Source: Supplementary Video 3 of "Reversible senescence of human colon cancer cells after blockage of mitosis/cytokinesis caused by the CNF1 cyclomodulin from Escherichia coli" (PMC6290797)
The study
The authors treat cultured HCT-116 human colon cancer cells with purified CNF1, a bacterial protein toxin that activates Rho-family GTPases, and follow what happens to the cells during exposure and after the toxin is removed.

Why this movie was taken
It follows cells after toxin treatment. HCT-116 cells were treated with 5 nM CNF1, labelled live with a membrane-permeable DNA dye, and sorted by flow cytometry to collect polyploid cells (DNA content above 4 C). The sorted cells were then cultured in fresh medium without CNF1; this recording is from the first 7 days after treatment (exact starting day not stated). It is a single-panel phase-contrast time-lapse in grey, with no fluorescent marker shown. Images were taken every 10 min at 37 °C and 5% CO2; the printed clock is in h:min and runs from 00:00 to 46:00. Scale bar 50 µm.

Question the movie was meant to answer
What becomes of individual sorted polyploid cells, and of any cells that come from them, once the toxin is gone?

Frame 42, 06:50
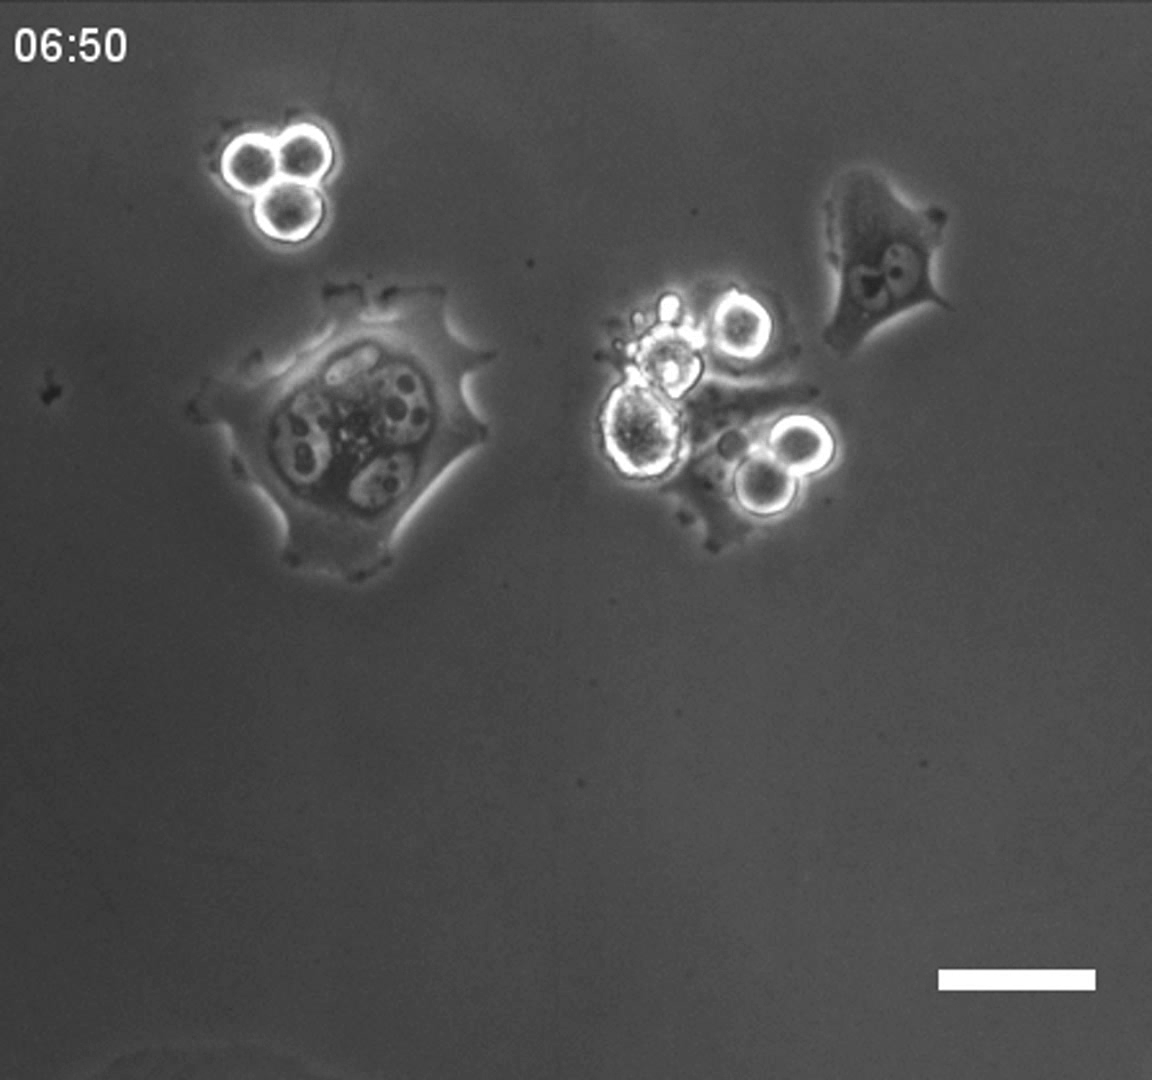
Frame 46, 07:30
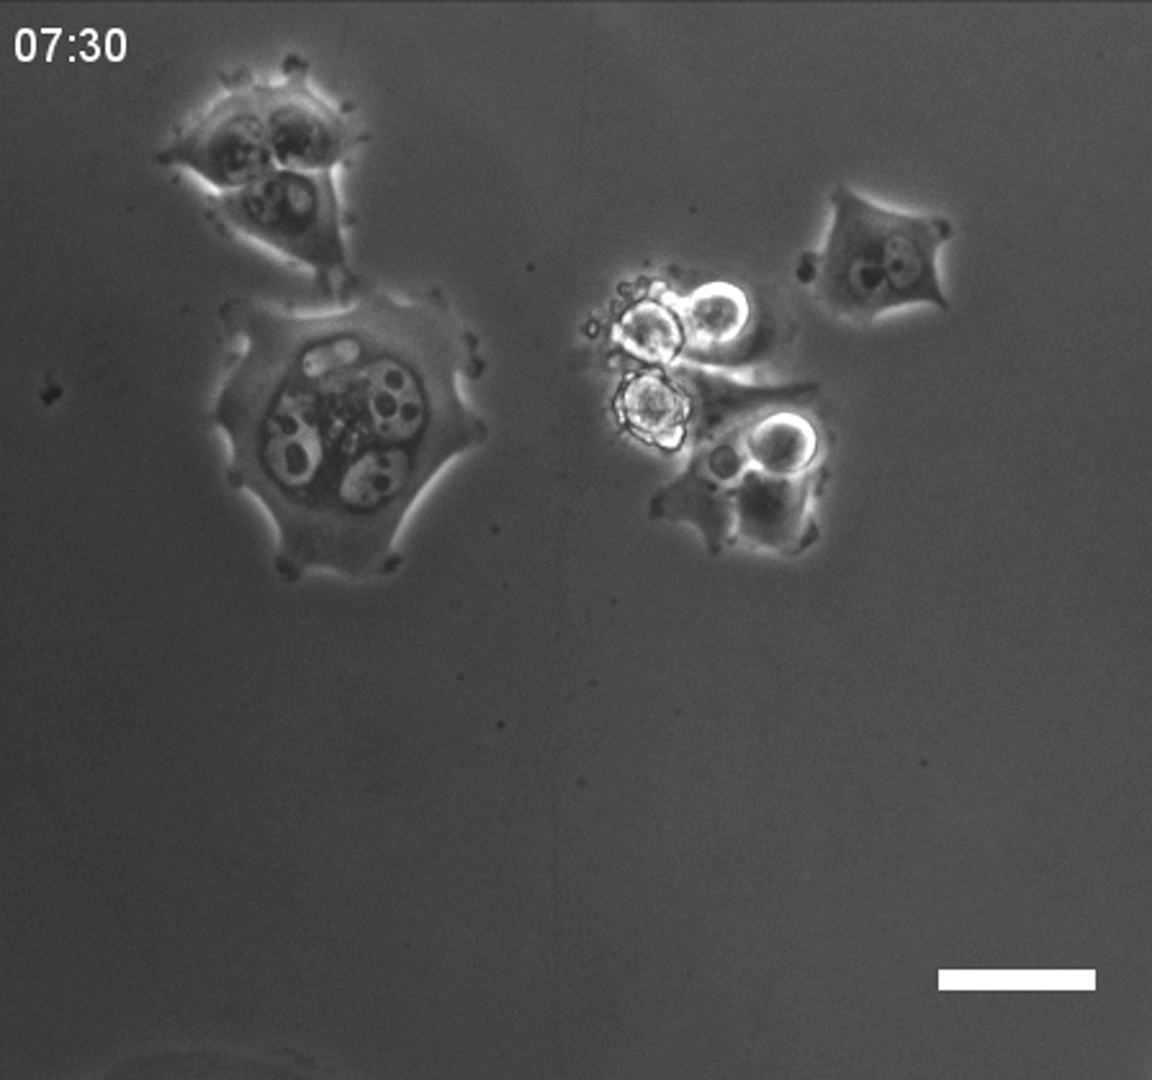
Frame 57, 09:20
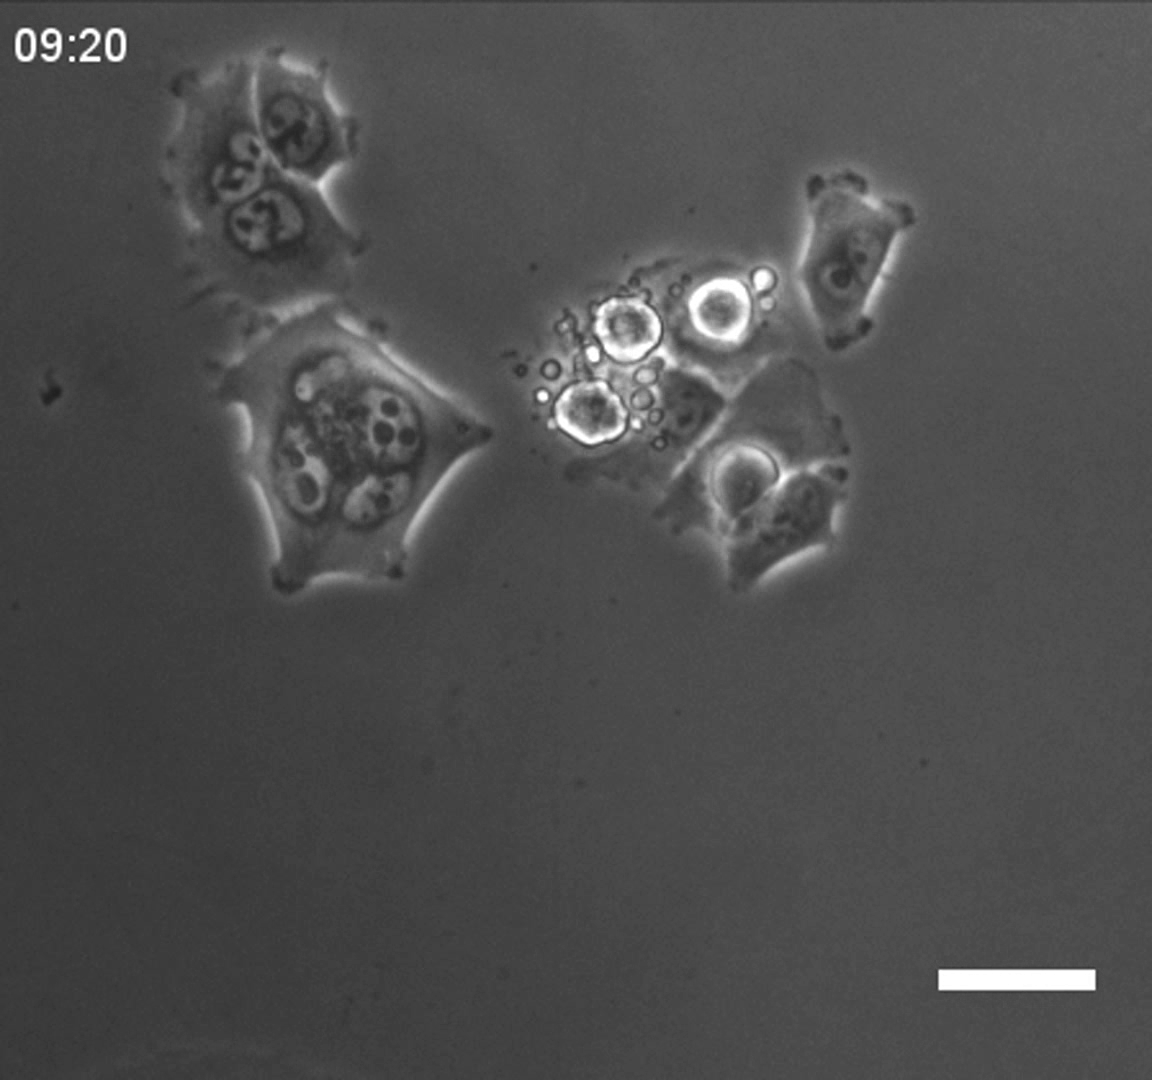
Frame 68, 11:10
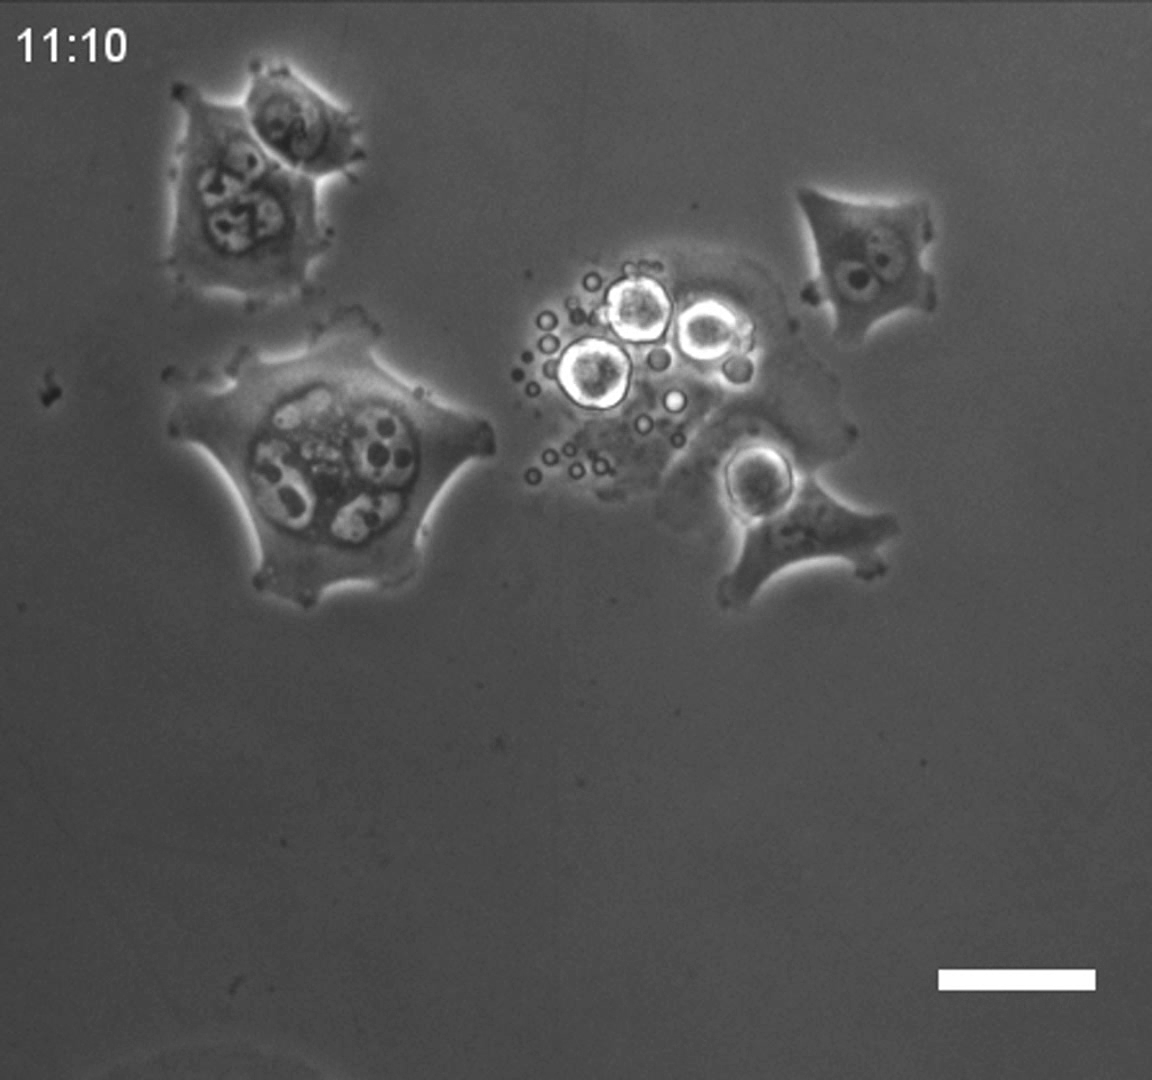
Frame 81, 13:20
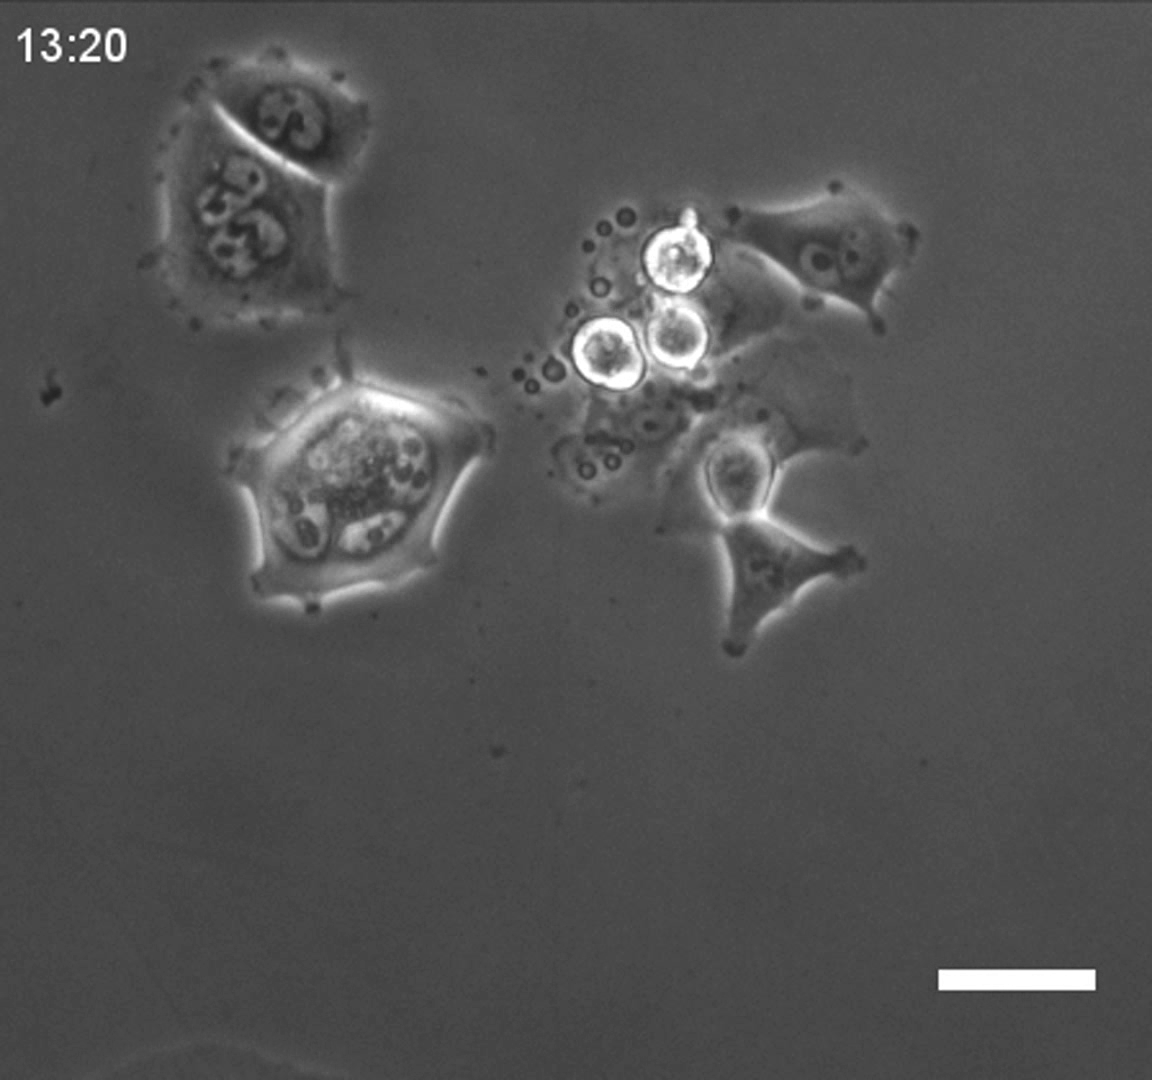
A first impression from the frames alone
Three-way cleavage is reversed by rejoining of two products, and the joined cell re-enters mitosis as one body. Three lobes at 06:30 re-spread with borders between them. One border can no longer be traced after about 09:10, the nuclei gather in one outline, and at 21:40 the whole body rounds as a single sphere. The joining comes about 2.5 h after cleavage, when all three had already re-spread as if separate. A tripolar split can therefore look like ploidy reduction and yet yield two cells, one of them multinucleate. Late furrow regression and fusion through a persistent bridge look alike here.

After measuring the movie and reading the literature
Three-way split undone when two daughters merge
One large colon cancer cell recovering from a bacterial toxin split into three, but about two and a half hours later two of the three merged back into one cell, which later entered division again as a single cell; the paper itself already reports the merger.

No membrane or midbody marker exists for this movie, so the joining is judged from phase contrast and its mechanism is untested. The count is one event, in the one tripolar parent followed through in this movie.

A large mononucleate HCT-116 cell recovering from CNF1 rounded at 05:40-06:20 and showed three lobes at 06:30. The lobes flattened into three cells with three bright borders meeting at one point. At 08:50 the border between the left and lower cells was complete. At 09:00 its inner part had gone while its outer notch remained, and by 09:10 no line was visible. Brightness between those two nuclei fell from 2.06 to 1.13 times background in one 10-minute step, while the line to the third cell went from 1.85 to 2.40. After that step the profile picks up nuclear interior and no longer discriminates, the control line is noisy too, and an automatic border trace gave overlapping values before and after. Later support is therefore visual: images and ridge maps show no line across the shared cytoplasm in sampled frames to about 20:00, with the third cell's border still bright.

The third cell rounded alone at 20:30 and split at 21:30. The joined cell rounded at 21:40 as one smooth sphere and began to cleave at 22:40. Two stacked cells would not easily give this. The observation is confirmed, with one correction: it was the joined pair, not all three products, that rounded as one.

The likeliest mechanism is late regression through an unsealed bridge, since the partners are fresh sisters and the border opened first near the three-cell junction. That is inference; fusion of fully separated sisters is not excluded. Nothing comparable was seen in sampled parts of the other three movies, but no tripolar division was followed there, so absence was not tested. A second possible border loss in this movie is not counted.

None of this is new. The paper's Results describe this very cell: tripolar division, then 'two of the daughter cells fused together and formed a multinucleated cell' at 09:10, with further division of progeny noted, and Fig. 2b marks it. Outside it, multipolar divisions after chrysotile gave three cells that fused into two, and multinucleate products cycled on; tripolar mitosis ending in polyploidy through cytokinesis failure is also reported. Timing detail from one cell remains, so interest is low.

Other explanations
1. Fusion of fully separated sisters: same end state; not excluded without a membrane or midbody marker; about 25%. The source authors say 'fused'. 2. Two separate cells overlapping, with the border out of view: against it, the neighbouring border stays visible in the same frames, no line crosses one thin spread outline in sampled frames for about 11 h, and one smooth sphere forms and then cleaves; for it, only the non-discriminating measures; about 4%. 3. Drift, splice or focus artefact: debris moved about 2 px or less, no repeated frames, neighbouring border sharp; about 1%. 4. The three borders were only partial furrows, never complete: this is a form of regression and cannot be separated from it; complete abscission was never shown.

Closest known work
Nearest: PMC6290797 (source; opened), the same cell and same event. Nearest outside it: PMC4891019 (opened at matching passages): chrysotile-treated RPE-1 and LC-HK2 cells; multipolar division into 3 cells followed by fusion to give two daughters (Fig. 3E, 3F), regression after 4-16 h in cytokinesis, and multinucleate products that cycle into multipolar mitoses; differs in agent and cell type. PMC13325660 (opened at passages): polyploidy after tripolar mitosis attributed to cytokinesis failure during or following it. PMC6721694 (opened at passages): cell-pair fusion and cytokinesis failure after heat stress, with multipolar divisions. PMC3208627 (opened at passages): active RhoA raises multipolar mitosis in tetraploid cells; no rejoining in the passages read. PMC2289843, PMC2719800 and PMC9957731 were seen only as abstracts. Left as new: only timing and border-opening detail from one cell.

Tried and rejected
Minimum-cost border tracing: did not discriminate; values before and after overlap. Between-nuclei profile after frame 55: confounded by nuclear interior. Sphere-size bookkeeping for the small sister: it touched a bright neighbour and the result varied with method and frame (about 67-91 px), so it was not used. Further merging among lobes at 21:30-24:00: cells overlap while rounded and identity cannot be followed. A second rejoining in this clone at about 33:20-34:20: one border fades, but cells overlap and lines reappear near frames 240-255; not counted.

